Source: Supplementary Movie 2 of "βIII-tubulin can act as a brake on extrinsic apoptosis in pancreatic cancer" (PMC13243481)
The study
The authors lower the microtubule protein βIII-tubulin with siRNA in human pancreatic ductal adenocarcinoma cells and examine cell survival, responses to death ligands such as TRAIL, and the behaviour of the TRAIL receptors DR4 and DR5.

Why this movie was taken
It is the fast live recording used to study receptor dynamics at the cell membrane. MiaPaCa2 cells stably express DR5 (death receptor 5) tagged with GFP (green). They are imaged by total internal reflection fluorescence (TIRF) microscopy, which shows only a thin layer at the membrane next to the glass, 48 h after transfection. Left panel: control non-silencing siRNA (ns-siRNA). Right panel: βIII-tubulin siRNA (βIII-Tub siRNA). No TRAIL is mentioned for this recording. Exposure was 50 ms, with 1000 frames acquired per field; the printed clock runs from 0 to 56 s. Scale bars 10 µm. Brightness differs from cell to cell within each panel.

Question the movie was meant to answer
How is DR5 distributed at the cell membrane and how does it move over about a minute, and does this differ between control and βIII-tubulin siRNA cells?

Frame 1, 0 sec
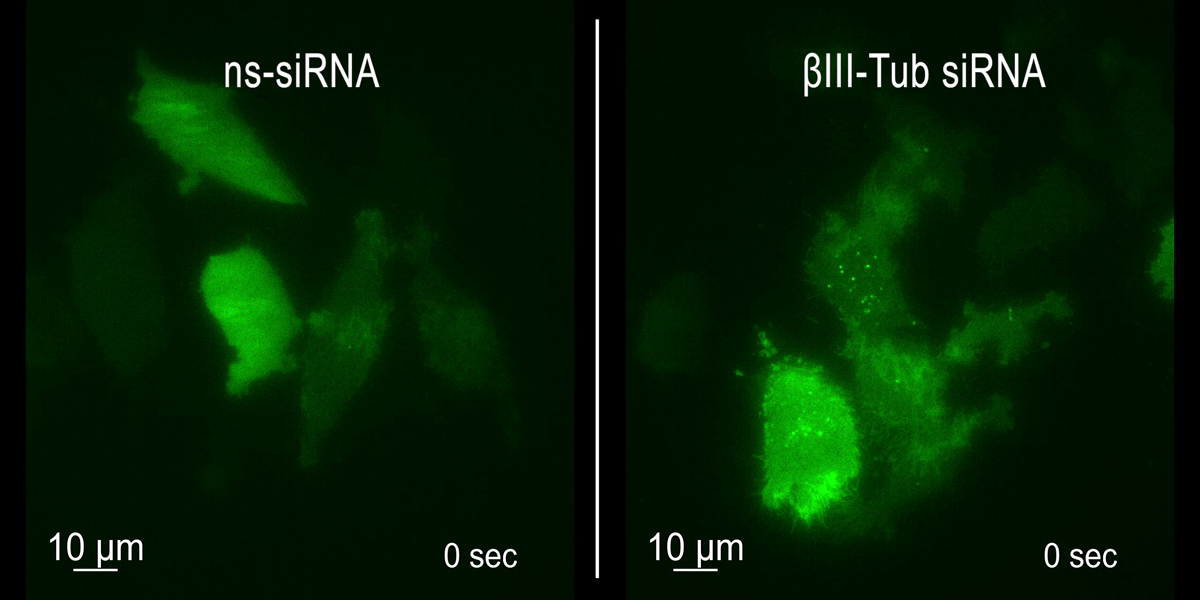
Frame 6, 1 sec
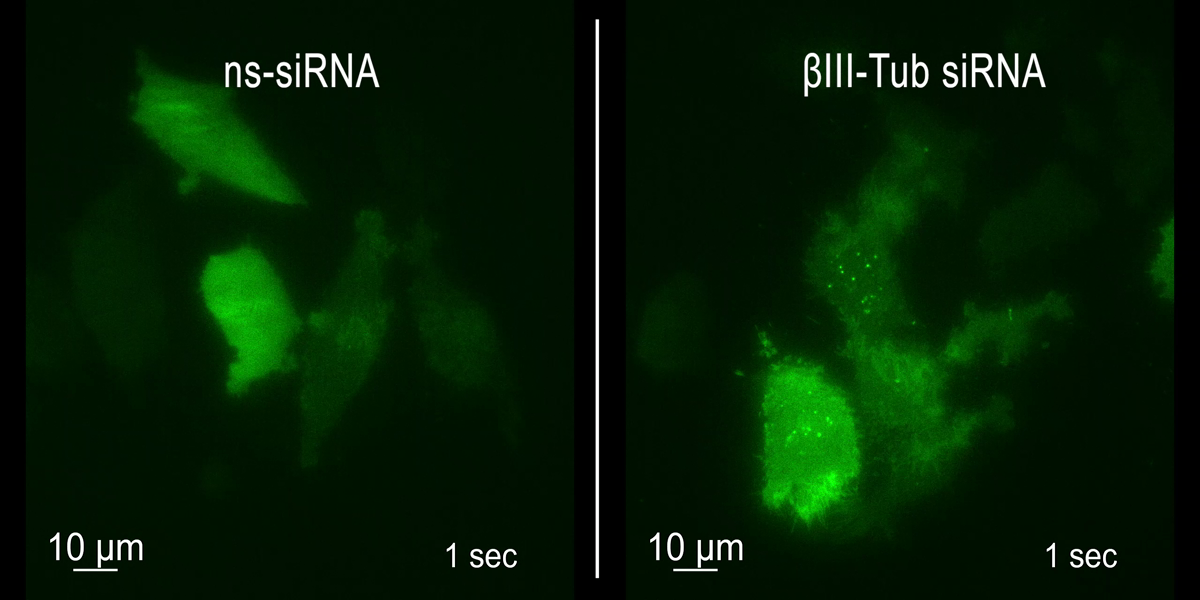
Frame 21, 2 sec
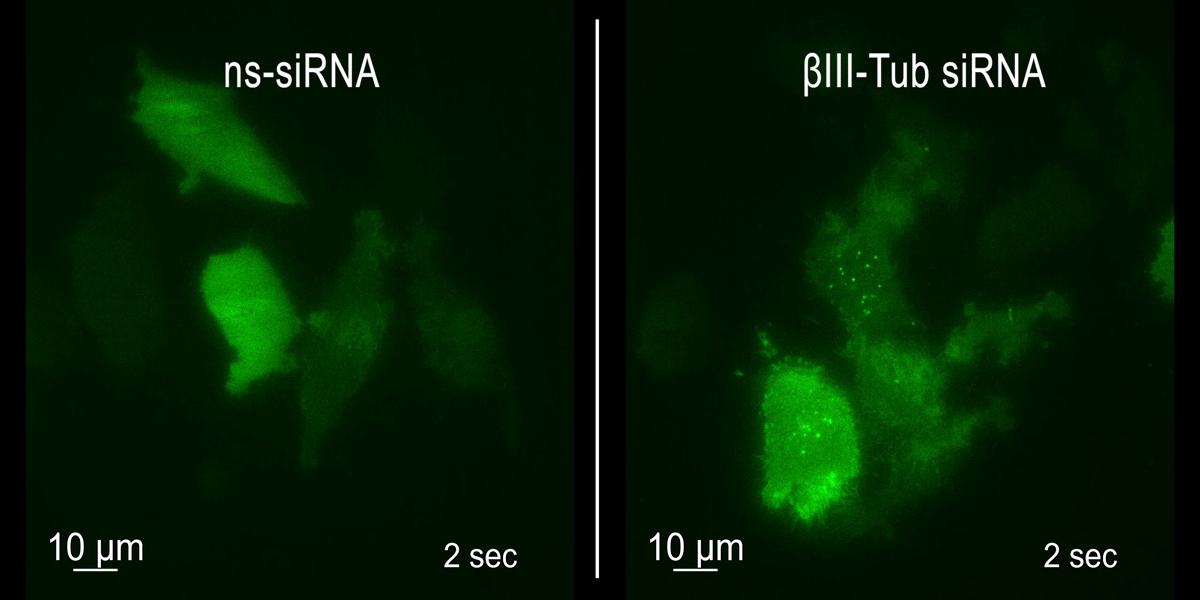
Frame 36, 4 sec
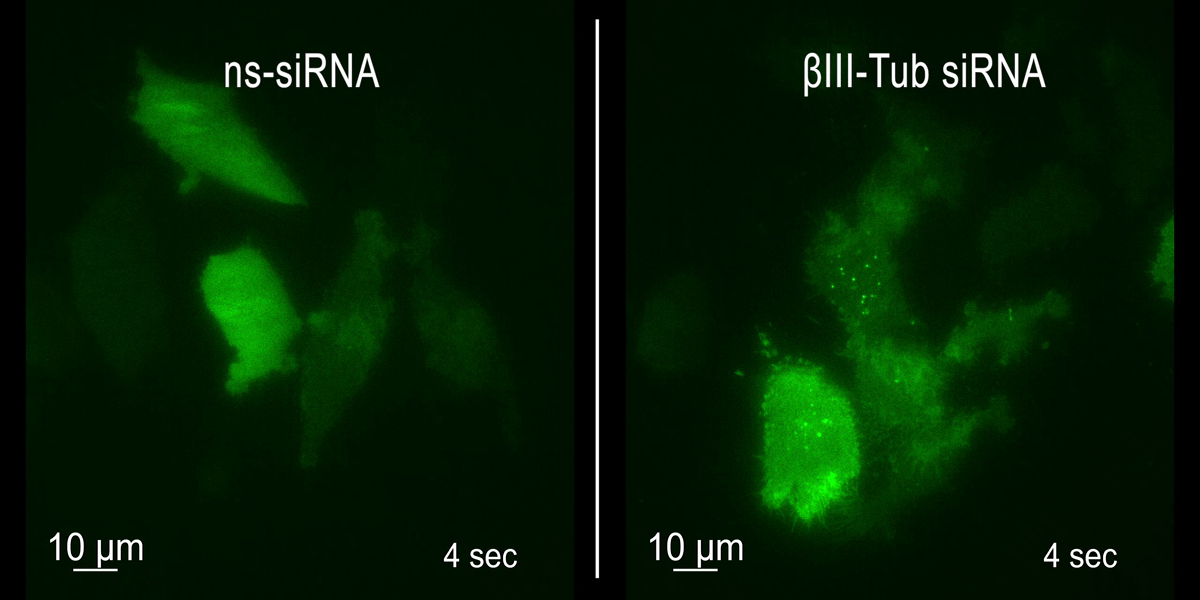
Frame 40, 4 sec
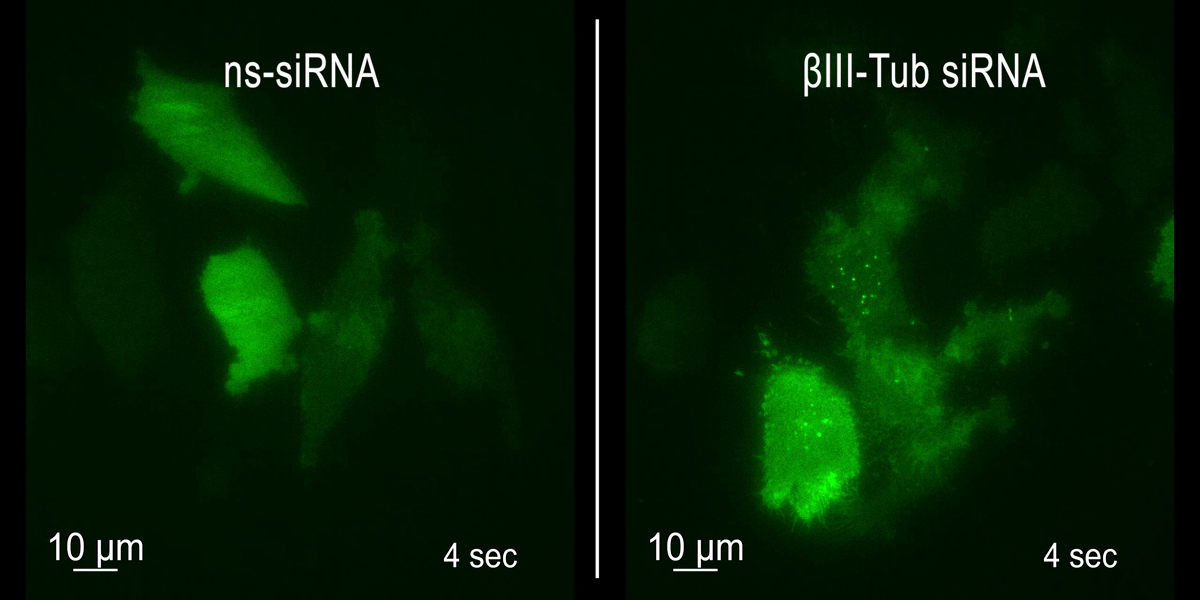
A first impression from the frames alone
DR5 puncta do not follow DR5-GFP level: the dimmer knockdown cell has the most and the bright controls have none that are clear. Frames: the moderately dim βIII-tubulin siRNA cell keeps about a dozen or more puncta throughout. The much brighter knockdown cell has fewer, and the two bright control cells stay diffuse. Knowledge: overexpressed death receptors can cluster through sheer concentration, which predicts more puncta in brighter cells. Inference: a state change in trafficking or receptor assembly, rather than receptor dose, may create the puncta. It occurs with no mentioned TRAIL, so it could be ligand-independent pre-assembly. One field per condition makes this suggestive only.

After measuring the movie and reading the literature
Brightness does not rule out dose-driven receptor clusters
In one movie, two knockdown cells show moving death-receptor spots that two bright control cells lack, but the brighter of the two knockdown cells has as many spots per area as the dimmer one, so the movie does not show that clustering is independent of receptor amount.

What cannot be tested here comes first. Dose independence needs spot density against membrane DR5-GFP in many cells of both conditions, a rescue, and membrane and vesicle markers. The movie offers one field per condition, so cause is open.

DR5 must gather into clusters to trigger cell death, and overproduced death receptors can cluster without ligand. The first reader argued that dose cannot explain the spots, because a dimmer knockdown cell has the most and bright controls have none.

Half of that holds. The dimmer knockdown cell keeps about 11 persistent spots (2.95 per 100 µm2), while 2 of 2 bright controls have 0.07 and 0.23 per 100 µm2. Artificial spots of 12 units or more were recovered there in 88% or more of trials, and display gain looks similar. Movie 1 repeats the contrast with one blebbing knockdown cell.

The ranking does not hold in the one available pair. The brightest knockdown cell has the same spot density (2.92 per 100 µm2; 1.47 against 1.56 at a stricter cutoff). Its clean interior holds fewer by number (7.0), and it looks sparser by relative contrast (0.23 against 1.63), which explains the reader's impression. Fig. 5A appears to show this same cell full of spots.

The bright controls are also uncertain measures of membrane dose. They keep 96-98% of their signal while two dim neighbours keep 78-82% and the bright knockdown interior 77%. I infer a refilling cytoplasmic or deeper pool. Evidence against a control-only effect: a smooth knockdown cell at the field edge keeps 94% and has few spots, and a spotted knockdown arm keeps 92%. Shape change may contribute.

Across regions, spot density rises with GFP level at a fixed cutoff (rho 0.62 for 11 regions, 0.90 for 9 without bright controls) but not clearly with a 25% relative cutoff (-0.02 and 0.53). Dose dependence is neither shown nor excluded.

Tracked spots move slowly (D about 0.022 µm2/s). This fits vesicles under the membrane or membrane clusters; spontaneous DR5 internalisation is known (PMC8514705).

The paper reports TRAIL-free clusters after knockdown. Its fixed-cell clusters are mostly single large bodies, with small dots in controls too, so they are not plainly the Movie 2 spots. Earlier work suggested raised surface DR5 and self-clustering after tubulin loss (PMC6298406), the explanation this finding hoped to dismiss.

Conclusion: spots in these knockdown cells are real and already reported. That they are independent of dose is not supported.

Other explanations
1. A trafficking or assembly state independent of dose (the reader's view). For: 2 of 2 bright controls nearly spot-free; a dim control (net 30) has 0.12 per 100 µm2 against 0.59 in a similarly dim knockdown region (net 35), though that is a single spot. Against: equal density in the bright knockdown cell does not separate state from dose; a knockdown edge cell is spot-poor. About 30%, not demonstrated.

2. Membrane dose drives spots. For: rho 0.90 over 9 regions, fixed cutoff. Against: 0.53 (p=0.14) with a 25% relative cutoff; a knockdown region with net 66 has 1.04 per 100 µm2 against 2.95 at net 48; bright controls, if their light is membrane receptor, refute it. About 30%.

3. The spots are vesicles near the glass, not membrane receptor clusters. For: round, mostly in a central patch, some last 56 s, D about 0.022 µm2/s. Against: no marker; MSD exponents 1.15 and 0.88 do not show directed transport; slow membrane clusters could look the same. About 50%, compatible with 1 or 2.

4. Dying-cell state. For: the Movie 1 knockdown cell blebs. Against: the dim Movie 2 cell is spread. About 20%.

5. Display scaling or lost sensitivity between panels. Made unlikely by noise gain and artificial spots. About 5-10%.

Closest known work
Nearest: PMC13243481 (opened; the source). Same TRAIL-free clustering after βIII-tubulin knockdown. Left as new: only the per-cell spot-against-level comparison, which does not support the reader, and the bleaching difference, from a handful of cells.

Nearest outside paper: PMC6298406 (opened by passages). Tubulin binds DR5; α-tubulin siRNA or microtubule drugs raise DR5 total and surface levels, with apoptosis without TRAIL that its authors suggest comes from overexpression and self-clustering. That is the dose explanation the finding tries to exclude. Differs: other isotype, no live spot counts in the passages read.

PMC8514705 (opened by passages): spontaneous ligand-free internalisation of DR4 and DR5; supports a vesicle reading; no tubulin knockdown in the passages read.

PMC9928464 (opened by passages): nimesulide promotes DR5 clustering in pancreatic cancer cells; a drug.

PMC7041945 (opened by passages): misfolded proteins assemble DR5 in intracellular ERGIC puncta without ligand; different trigger.

PMC8720280 (opened by passages): the DR5 ectodomain restrains clustering without ligand.

PMC11830069 (search abstract only): ligand-independent DR5-driven apoptosis under the integrated stress response.

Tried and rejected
- First segmentation script gave no output; repeated in a check.
- Raw local-maximum counts rejected: stripes and edges in bright controls gave 14.7 and 23.8 maxima above 5 units. Replaced by compact, persistent spots.
- Detection failure on bright controls rejected by artificial spots.
- Panel display-gain difference made unlikely by noise scaling.
- Saturation: none in dim cells, 0.4% of pixels in the bright knockdown cell.
- Movie 1 counts above 8 units unusable: control noise gives 69-124; only 20 units used. At later times (from about 25 min) controls reach 0-2 and the knockdown cell falls to 3-17 as it brightens.
- Slow fading as a control-only feature rejected: a knockdown edge cell keeps 94% and an arm 92%.
- Relative cutoffs go against dose dependence, fixed cutoffs for it; neither is taken as proof.
- Three searches found no spot-against-level test in tubulin knockdown; a limited open-access search.

